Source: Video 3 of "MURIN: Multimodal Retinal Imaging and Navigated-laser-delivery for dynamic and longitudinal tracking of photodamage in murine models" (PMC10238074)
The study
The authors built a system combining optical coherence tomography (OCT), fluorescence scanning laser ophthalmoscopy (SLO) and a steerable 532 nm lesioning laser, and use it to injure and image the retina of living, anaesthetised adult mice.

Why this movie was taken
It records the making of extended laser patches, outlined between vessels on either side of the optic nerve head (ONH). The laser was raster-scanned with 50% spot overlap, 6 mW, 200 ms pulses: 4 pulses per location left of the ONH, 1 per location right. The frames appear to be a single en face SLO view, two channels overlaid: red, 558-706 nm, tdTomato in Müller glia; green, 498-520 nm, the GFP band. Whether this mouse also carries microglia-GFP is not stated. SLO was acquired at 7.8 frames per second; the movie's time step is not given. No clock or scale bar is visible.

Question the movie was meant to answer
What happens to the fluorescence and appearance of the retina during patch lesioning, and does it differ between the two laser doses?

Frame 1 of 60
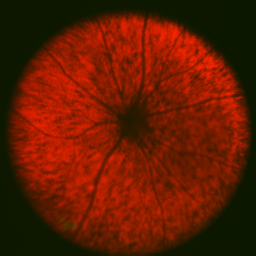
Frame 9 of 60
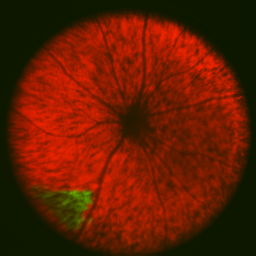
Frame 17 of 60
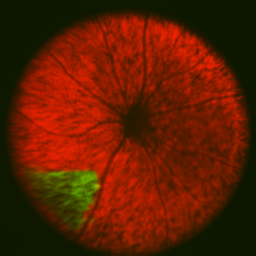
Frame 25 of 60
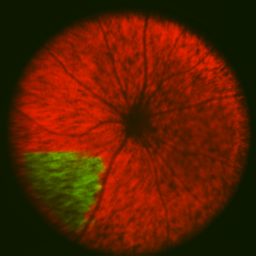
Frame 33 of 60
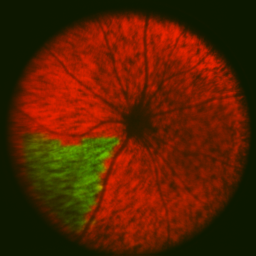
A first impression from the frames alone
Laser light turns tdTomato-bright glia GFP-band bright while the glial texture survives. Seen: tdTomato-band emission falls and GFP-band emission rises only where the raster passes, within a few frames. The converted sheet keeps the fine striations it had before. It does not recover by frame 60. Inference: the new emission comes from altered tdTomato in the same cells, by photoconversion or unmasking of a green-emitting form; induced autofluorescence remains possible. It matters because GFP-band signal after lesioning could be mistaken for GFP-labelled microglia, and lost tdTomato for dead glia.

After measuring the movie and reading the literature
Laser turns red-labelled retinal glia green
Where the 532 nm laser hits the living mouse retina, the red label in support cells (Müller glia) dims and a green signal with much the same fine pattern appears, as the source paper itself reports and illustrates.

What is untested comes first: neither the movies nor the paper's passages read include a laser-treated retina without tdTomato, an emission spectrum or a lifetime. The chemical cause is therefore inferred.

What is seen is clear. In this eye all four laser patches, two on each side, become green. On the left, green rises from about 7 to 65 display units and red falls from about 157 to 78. The two steps lie within three frames in 97% of 8,535 pixels. On the right, with one pulse, green rises throughout both patches, but red falls only about 8-25% relative to unlasered retina, and in one patch only 60-89% of pixels show a fall. Unlasered retina gains no green.

The new green carries the fine pattern that red had before exposure: local-shift correlation is 0.65-0.76 against a null of 0.13-0.19. It is 0.43 when the whole left region is given a single shift, because the tissue moves unevenly. This supports Müller glia as the source or at least as the pattern. Nothing recovers by frame 60; in the earliest left patch both channels fade further.

In Video 1, three of three new lesions turn green at their own pulse and eight of eight old ones stay green; red clearly falls in two of the three. Videos 2 and 4 are OCT only.

The best explanation is photoconversion of tdTomato, about 88% likely as the main source. Autofluorescence is the main rival and probably a minor part, since Fig. 7 histology shows green at the RPE as well as in inner-retinal cells. The paper's control mice lack GFP microglia, which excludes GFP but not autofluorescence.

This is the source paper's own result. Abstract, Results, Figs 5-7 and Discussion report it, with persistence and returning tdTomato at day 7. It says photoconversion had been described before and claims the first in vivo retinal case. My searches found related pitfalls with dyes, and nothing earlier in retina, within openly licensed abstracts only. What I add is measurement: timing, texture match, and an unexplained joint fading most likely due to the focal shift the authors note. The warning about mistaking converted tdTomato for GFP cells follows from their control. The first reader saw correctly and interpreted sensibly; the finding is already published with this very movie.

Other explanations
1. Laser-induced autofluorescence (RPE, outer retina, flavins): about 10% as main source, probable as a minor part. For: increased green at the RPE in Fig. 7, and GFP-negative mice do not exclude it. Against: green carries the pre-laser red texture, though overlying glia could pattern light from below. Deciding test (tdTomato-negative retina) cannot be run here.
2. GFP microglia: about 1%. Against: no microglia pattern before the laser and the GFP-negative control.
3. Unmasked pre-existing green tdTomato fraction: cannot be separated from conversion here; included in the 88%.
4. Laser leak, display scaling or splicing: about 1%. Against: laser flashes appear in red while green persists; no splice or clipping; unlasered green is flat.
5. Focus shift alone: cannot produce a local roughly ninefold green rise with sharp edges, but could explain later dimming of both channels; the paper reports a focal shift.

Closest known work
PMC10238074 (source, opened): nearest known; same movie, effect and interpretation, plus GFP-negative control and day-7 follow-up. It says photoconversion was described before (its refs 17, 18), whose titles I could not retrieve. What remains beyond it is only numbers: timing, texture match and the later joint fading.
PMC8775990 (opened): multiphoton bleaching of tdTomato and other red proteins; cites DsRed photoconversion; no retina or green product in passages read.
PMC3443454 (opened): tdTomato as a plant marker; no conversion in passages read.
PMC11543600 and PMC6392149 (search abstracts only): photoconverted dyes mimicking another channel's label; same pitfall, different fluorophores.

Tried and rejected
Clipping and splices: none. Drift: up to about 4 px and different across the field, so texture was compared with local shifts. Texture without local shift was weaker in the lower left (r 0.41), and one shift for the whole left region gives 0.43. Laser leak: rejected with Video 1. My first reading that right-side red 'hardly changes' was revised: exposure-aligned and control-corrected, it falls about 8-25%. Dose comparison is confounded by initial red brightness (159 against 86) and time since exposure. Red also drifts without exposure: some left spots brightened from about 150 to 198 before the raster arrived, so raw red values alone are not a safe measure.

